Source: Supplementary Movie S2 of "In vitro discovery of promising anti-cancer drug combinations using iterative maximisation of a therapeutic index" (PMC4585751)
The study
The authors use a semi-automated, iterative search for drug combinations that act on colorectal cancer cell lines more than on reference cells. They then study one combination further: 17-AAG, Afungin and Trichostatin A.

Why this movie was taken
It shows one drug of that combination alone, 17-AAG, listed as a heat shock protein inhibitor. Companion movies show the full combination (S1) and bortezomib, a proteasome inhibitor (S3). The cells are MelJusoYFP (MelJuSo is a human melanoma line), filmed in a single field. The image is grey transmitted light, apparently phase contrast; any green or yellow signal would presumably be YFP. The text available does not say what the YFP reports; in this line it is often a ubiquitin-YFP reporter that builds up when proteasomal breakdown is blocked, but that is unconfirmed here. Dose and frame interval are not given. The printed clock runs from day 0, 0:00 to day 2, 22:00 (70 h). Scale bar 200 µm.
Question the movie was meant to answer (inferred): do the shape, number or YFP signal of the cells change during 17-AAG treatment, and if so, when and in which cells?

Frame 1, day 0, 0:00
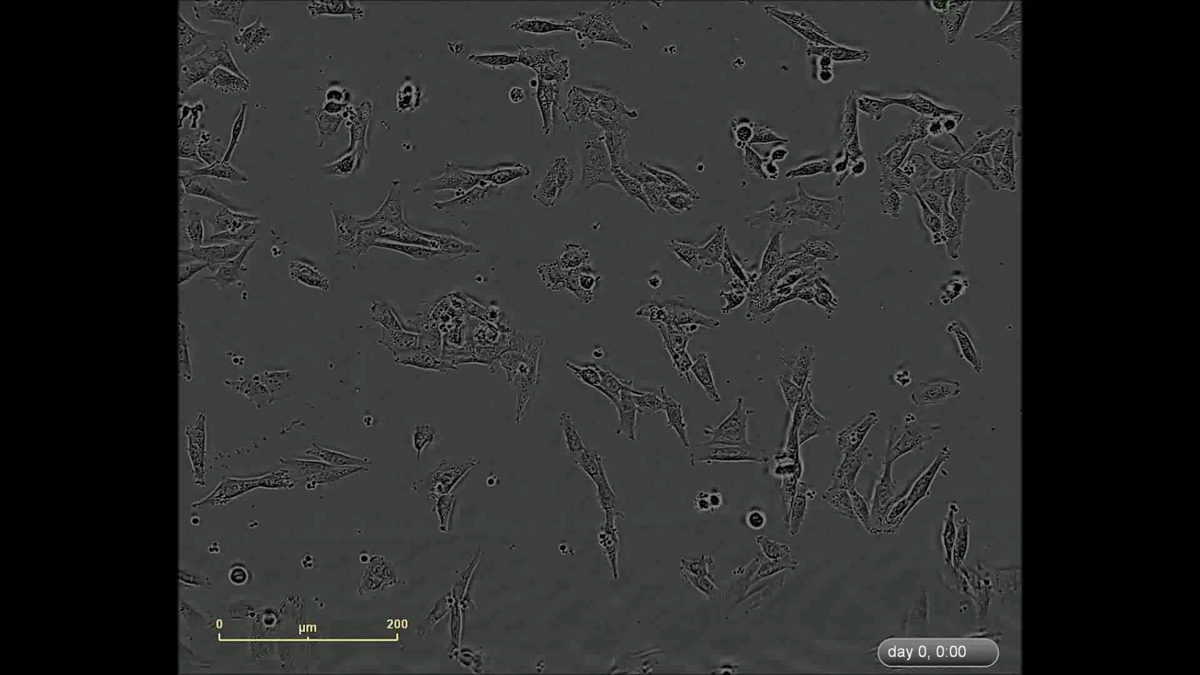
These human melanoma cells (MelJuSo) grow attached to the dish: integrin adhesions anchor them, actin and microtubules hold them stretched, and they round up briefly to divide before spreading again. 17-AAG is known to occupy the ATP pocket of Hsp90, the chaperone that keeps many kinases folded; in other melanoma lines it depletes CRAF, BRAF and CDK4 while Hsp70 rises in compensation (PMC2965833). Unsupported clients are usually ubiquitinated and sent to the proteasome, so growth and survival signalling can fade over hours. The film asks whether this changes cell shape, division, survival or YFP. If the YFP is the ubiquitin fusion used in this line elsewhere (PMC3507821), which is unconfirmed here, it would be almost undetectable at rest and rise when proteasomal clearance falls behind.

At the start of the clock the population is dividing. Most cells are well spread, spindle-shaped or polygonal, alone or in small groups with ample free surface. Among the round, refractile minority, two smooth spheres carry a bar across the middle, as expected of a metaphase plate, and a cell within a column of spread cells holds two parallel bars, as in anaphase; several touching pairs are probably new daughters. Small clustered beads nearby are probably blebs or debris from cells already lost. YFP is essentially undetectable, apart from one round cell at the upper edge. How long the drug has been present is not stated, so this is a reference state rather than a proven untreated baseline.

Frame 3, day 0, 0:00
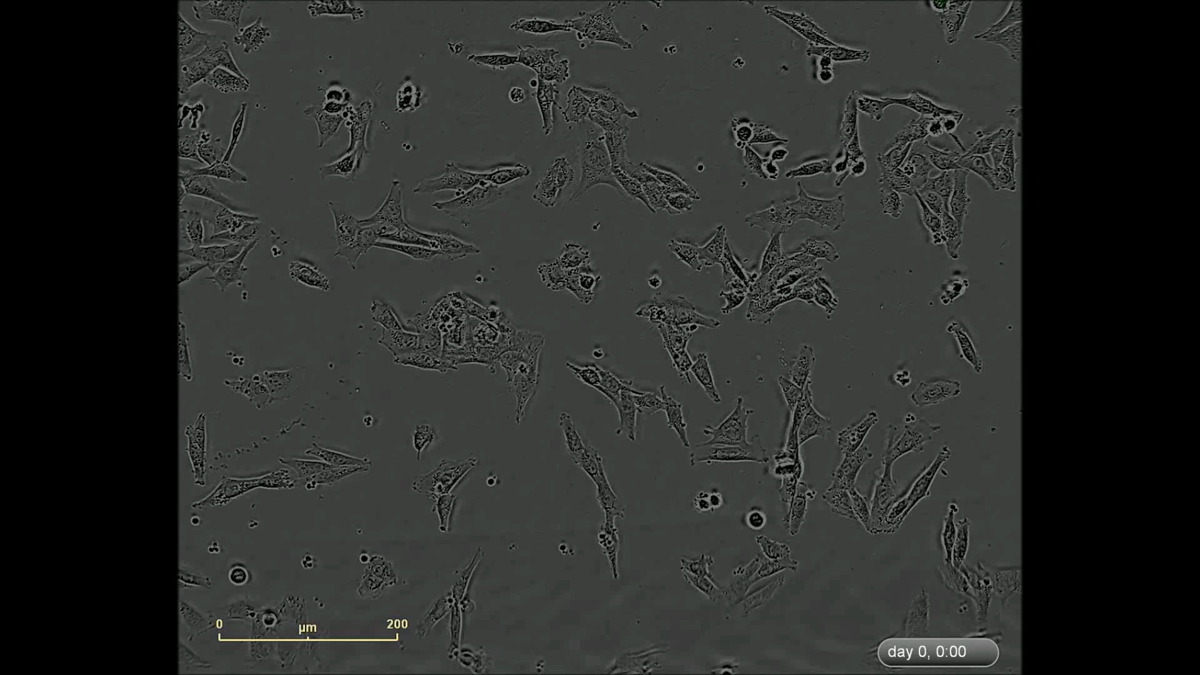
The melanoma cells do not visibly change here, and the clock still reads 0:00, so this stillness reveals nothing about how they respond to 17-AAG. The same spindle-shaped and polygonal cells keep their processes and contacts, the same minority stays rounded, and no cell divides, detaches or begins to bleb. Losing Hsp90 clients and the signalling they support would take hours, so no drug effect could be expected over this interval.

The YFP signal at the upper edge is still confined to the same spot, by a rounded body next to a spread cell, with the rest of the field dark. That makes it more likely to be a real pre-existing source, either a cell with unusually high reporter or autofluorescence from a dying one, than the start of a population-wide rise.

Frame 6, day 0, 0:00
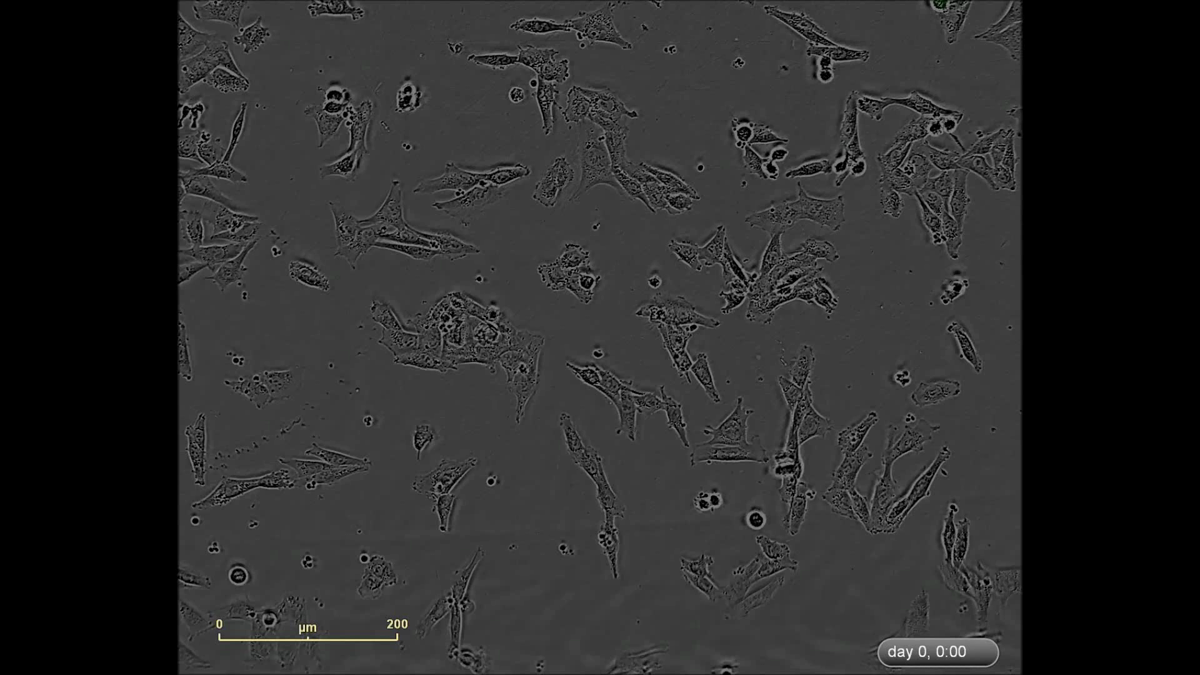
The melanoma cells again show no change, and the clock still reads 0:00, so this remains the same starting state and says nothing yet about Hsp90 inhibition. Spread cells keep every process and contact, and the YFP signal stays confined to the spot at the upper edge. The faint field-wide shift in background also covers cell-free areas, so it is not a change in reporter.

The rounded minority is mixed, and part of it is clearly in mitosis. The spheres with a bar across the middle look like metaphase cells with the plate seen edge-on, and the paired bars in the column cell look like separating chromosomes. Others are tight clusters of small refractile beads, more like the blebbed remains of dying cells. Later frames can test this: mitotic cells should split and respread within a few hours, whereas arrested or dying ones would stay round, bleb or lift off.

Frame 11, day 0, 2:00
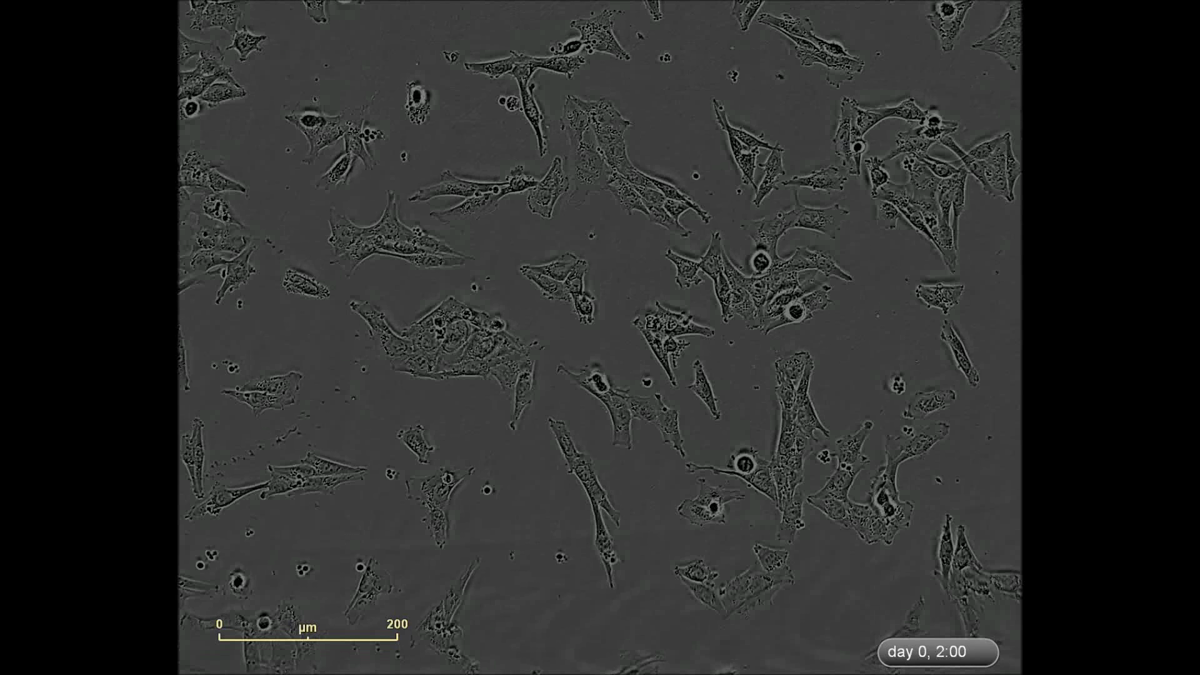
Two hours on, the melanoma cells are still dividing, motile and well attached, so any loss of Hsp90 clients has not yet disabled the spindle, actin-driven protrusion or adhesion. The cell that held two parallel bars in the column has gone, and only spread cells lie there, as expected if anaphase finished and both daughters flattened. Near the upper right, where several round cells sat in pairs, there are now flat, pointed cells; a round doublet in the lower centre has given way to a spread cell, and the metaphase-like sphere at lower left has become a dense mound with a flat skirt. Most of these are probably cells respreading after division, though recovery from handling could contribute.

Meanwhile other cells have rounded: smooth, dense spheres about 20 µm across now sit within the central group and beside the column. The one beside the column carries a bar like a metaphase plate, so it has very probably entered mitosis. Bead clusters persist, fitting the earlier idea that they are remains.

The YFP spot at the upper edge is no longer evident although a rounded cell remains there, and no cell-specific rise has appeared.

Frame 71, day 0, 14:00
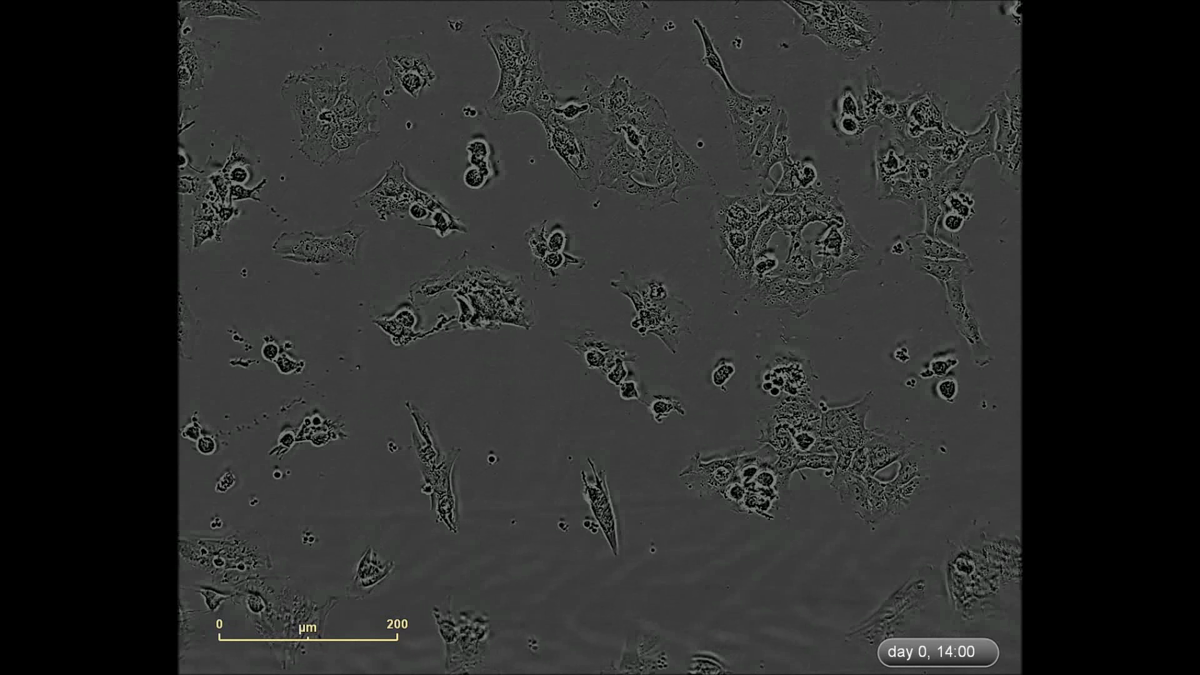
The melanoma population has diverged over these twelve hours: some cells flatten into thin, broad sheets, while from about 8 h onward many others lose their spread shape. A metaphase-like sphere is still present at 8 h, but rounding then outruns ordinary mitosis: smooth rounded bodies are about three times as numerous at 14 h as at the start. At the top of the column the course is clear. Cells still stretched at 8 h are separate spheres at 10 h, lumpy at 12 h and a beaded cluster by 14 h, which looks like rounding followed by blebbing and death rather than division. Other spheres remain smooth, so their fate is open.

The groups at centre-right have become wide islands with ruffled margins. By 14:00 gaps have opened inside the upper island, and the long lower-centre spindle, which looks like a chain of cells, has shortened since 12:00, so contacts and adhesions are being remodelled or lost. The timing fits loss of Hsp90 clients; AKT, and FAK in other cells, support survival and adhesion. With no untreated control, that link is a guess.

No cell shows a clear YFP rise. The same line given bortezomib, in the companion film, is brightly YFP-positive in most cells by this time, so proteasomal clearance is probably not blocked here.

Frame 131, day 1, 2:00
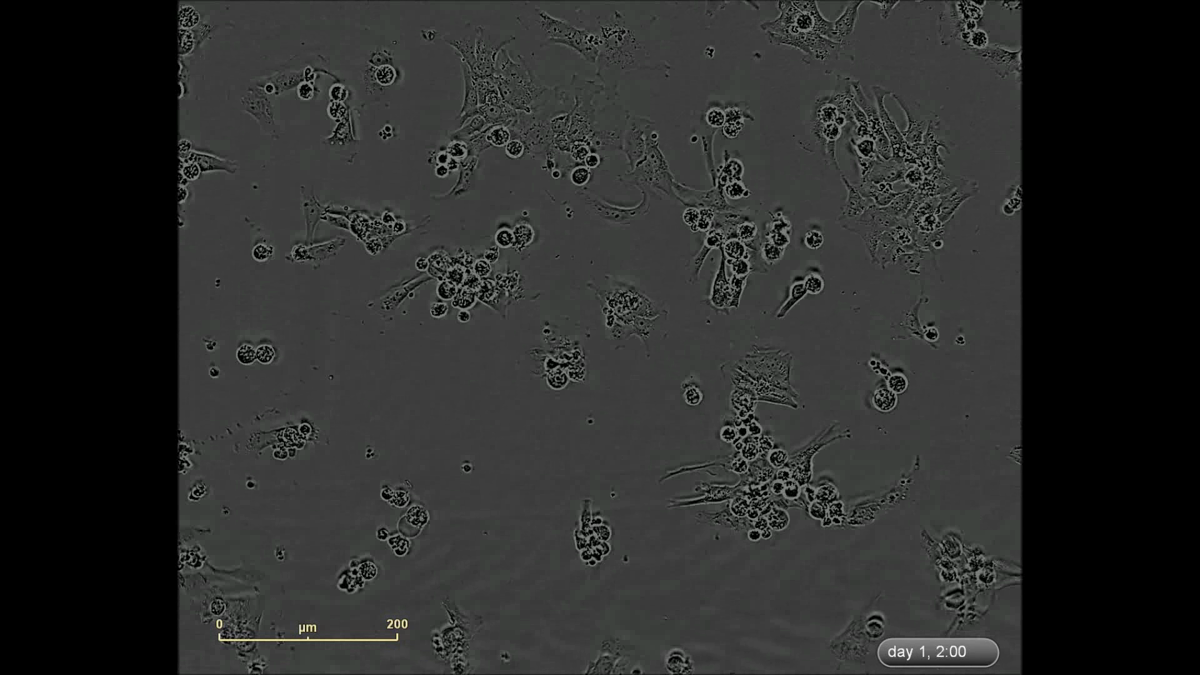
Between 14:00 and 26 h, the melanoma cells shift strongly from spread to rounded, with smooth spheres most numerous near 22 h. Spheres with granular interiors now crowd together in clumps, many on top of cells that are still flat. The gapped centre-right island has largely given way to such clumps, with tapered tails left behind. Adhesion is probably giving way while the cortex still contracts, as expected if Hsp90-dependent kinases such as FAK and AKT are lost, but neither was measured.

Much of this rounding is not mitotic. The isolated pair near the left margin was two separate, spread cells at 12 h that rounded by 16 h, and a second pair on the right was still spread at 20 h; both then stay round. Their being side by side therefore does not make them newly divided daughters. The lower-centre spindle likewise broke up between 14 and 16 h into a knot of unequal round bodies, with no neighbour seen joining; rounding of the cells in that chain plus blebbing is the likeliest origin.

The response is uneven: flat cells persist in the upper groups, and a forked central cell pulled in its processes by 26 h without rounding. No YFP rise is evident in any cell.

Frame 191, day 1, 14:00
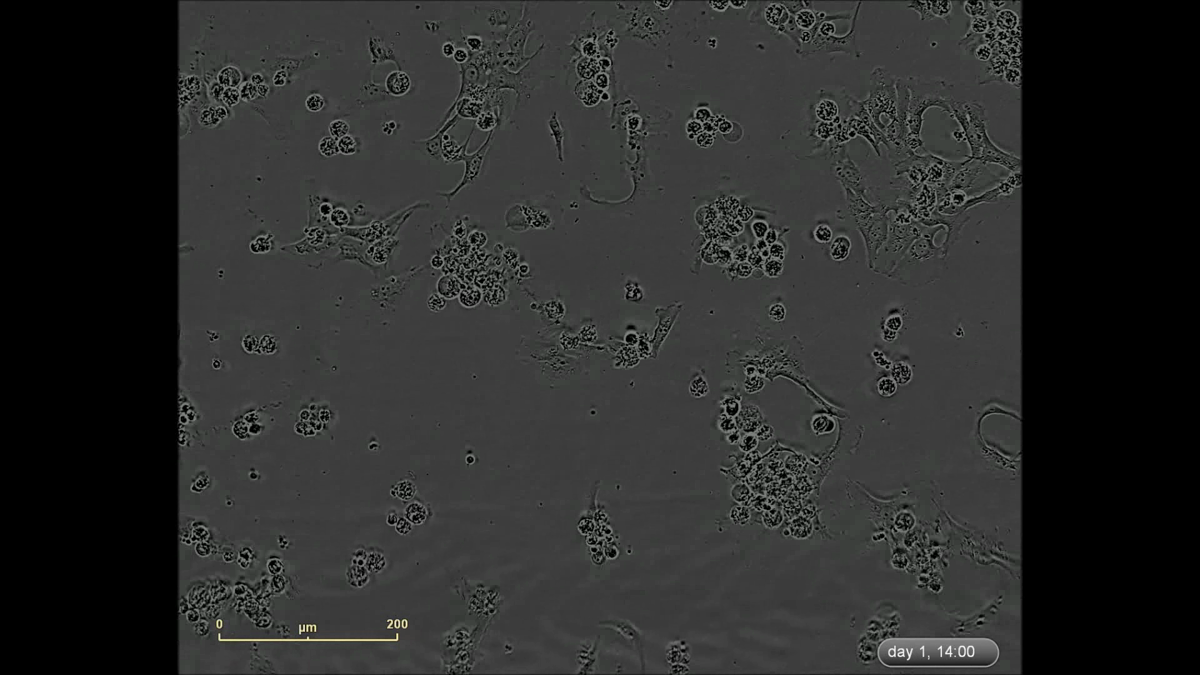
By 38 h the melanoma cells have sorted into two states: compact balls of rounded cells, and a persistent set of flat cells that still adhere and pull. The loose clumps have tightened and lost most of their tails, probably because round cells keep cell-cell contacts while flat neighbours contract and gather them.

Many spheres have lost the smooth, bright rim they had at 26 h and are now dull and coarsely granular, as expected if their membranes and cytoplasm are failing. The isolated pair near the left margin has done the same and has not respread in 12 h; since these were two spread cells that rounded separately, death is likelier than a stalled division. Other cells carry pale, clear balloons, the first seen at about 28 h, probably large membrane blebs in dying cells.

The flat cells at upper right now stretch around cell-free holes with smooth, concave edges, as expected of actomyosin tension between remaining anchor points. Below them, a similar ring was closed at 36 h, but one side had given way by 38 h. Adhesion is thus failing cell by cell, not everywhere. No YFP rise is evident, even in the clumps.

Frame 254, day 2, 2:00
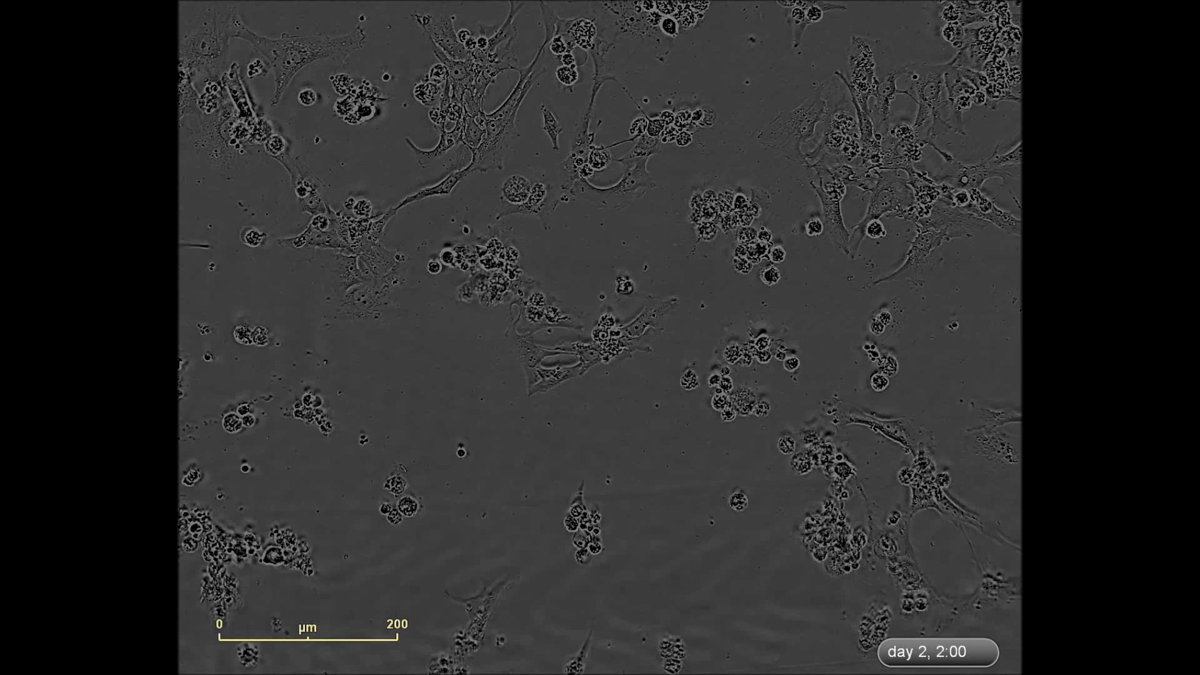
The flat melanoma cells are still pulling and are now re-extending, so 50 h looks like persistence of a subset rather than uniform collapse. A long cell now bridges the upper-middle and left-centre groups, broad cells have spread at upper left, and the central group has stretched into a web.

Contractile flat cells probably also move the rounded ones. At 40 h only a thin strand still closed the lower-right ring. By 42 h that strand was gone and the main clump had jumped about 60 µm toward adherent cells, as if pulled when its opposite anchor let go. Some of the ring's spheres remain as an arc. Between 48 and 50 h a long flat cell emerges at the displaced clump's edge, either by respreading or by leaving cover. The upper-right holes have also been remodelled.

Many isolated round cells, including the left pair, are dull and granular and have still not respread, supporting death. Survivors may be protected by HSF1-induced Hsp70 or falling active drug, but this is a guess. No YFP rise is evident.

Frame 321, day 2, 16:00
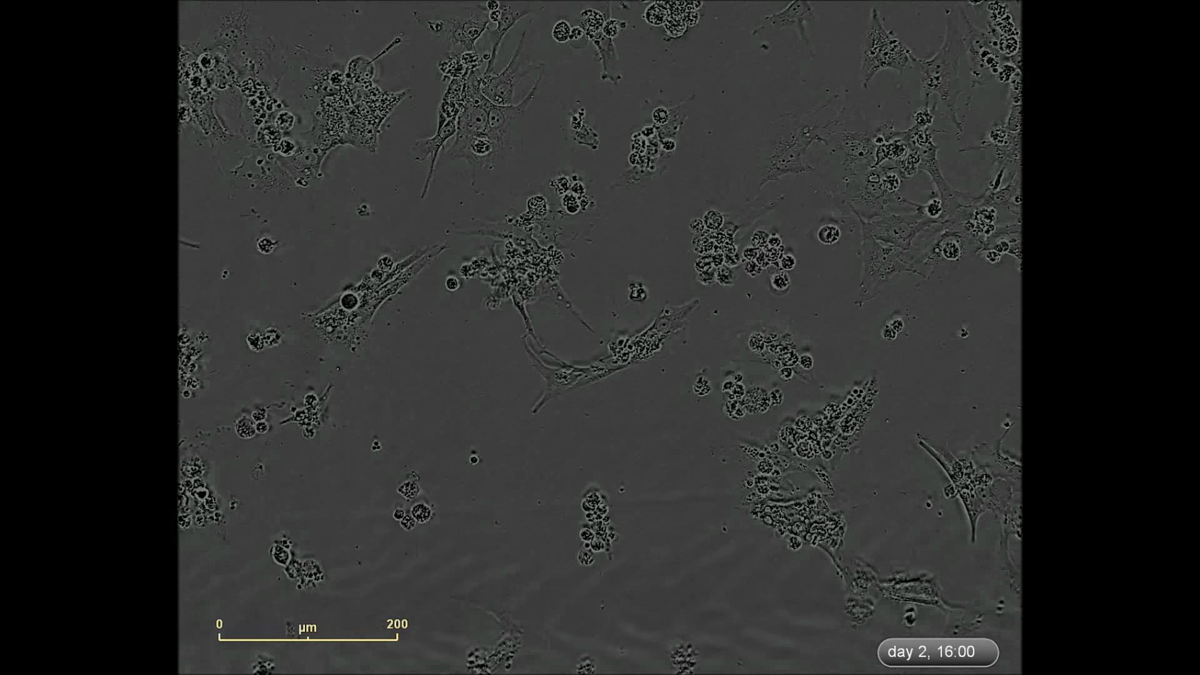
The surviving melanoma cells remain contractile and motile at 64 h, continually breaking and remaking attachments. The bridge between the upper-middle and left-centre groups is gone, and the central web has narrowed into stretched strands. Within the last two hours a long tail below a bead-laden upper-left cell disappears, probably retracted as an anchor released, while a lower-right cell draws into a narrower, pointed form.

Death probably continues beside them, though smooth spheres are now scarce, at roughly their starting number. On the bead-laden cell, a granular sphere about 25 µm across at 62 h gives way to a larger, pale balloon by 64 h, as expected if its membrane failed and it swelled.

Flat cells and rounded material are now more closely combined. The lower-right clumps have spread into angular masses with processes, and flat cells elsewhere are packed with beads. Survivors may be carrying or engulfing dying neighbours, or cells within clumps may be respreading; vacuolation could look similar. A beaded cluster at left has grown thin processes, so such clusters can contain living cells. The isolated left pair still has not respread. No cell shows a YFP rise.

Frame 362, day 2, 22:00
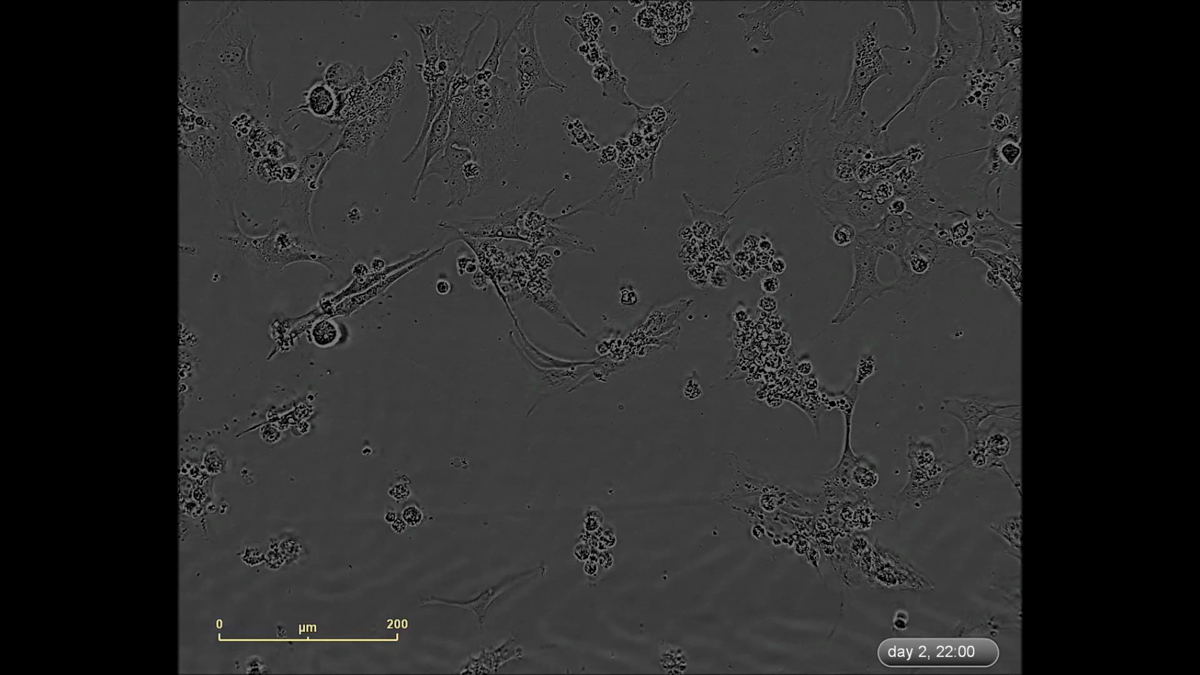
The flat melanoma cells are still spreading and pulling at 70 h, so 17-AAG has left a persistent adherent population that collects rounded neighbours. A thin flat cell reached the lone rounded body at left by 68 h and now carries it on its back, so the body was picked up rather than respread. The diagonal cell below has drawn into taut strands reaching the central web, as actomyosin tension would do. At 68 h a fine process from it touched the isolated left pair; by 70 h beaded material sits at its tip and the pair is gone from its old place, so it was very probably dragged in.

Some cells still round or die. A dense sphere on the diagonal cell at 64 h was a cluster of beads by 66 h. Between 68 and 70 h two cells, one beside the bead-laden upper-left cell and one against the diagonal strands, appear as bright-rimmed, granular spheres about 30 µm across, compared with about 20 µm for the mitotic-looking spheres at the start. They lie where flat cells lay two hours before, so they are probably newly rounded, enlarged survivors. Neither shows a plate; late death or an abnormal mitosis in a polyploid cell are both possible.

At lower right, separate clumps have merged into a chain, tethered by a thin stalk to a spread mass. No YFP rise has appeared. The film ends with uneven rounding and probable death, but without an untreated control it cannot prove Hsp90 dependence.

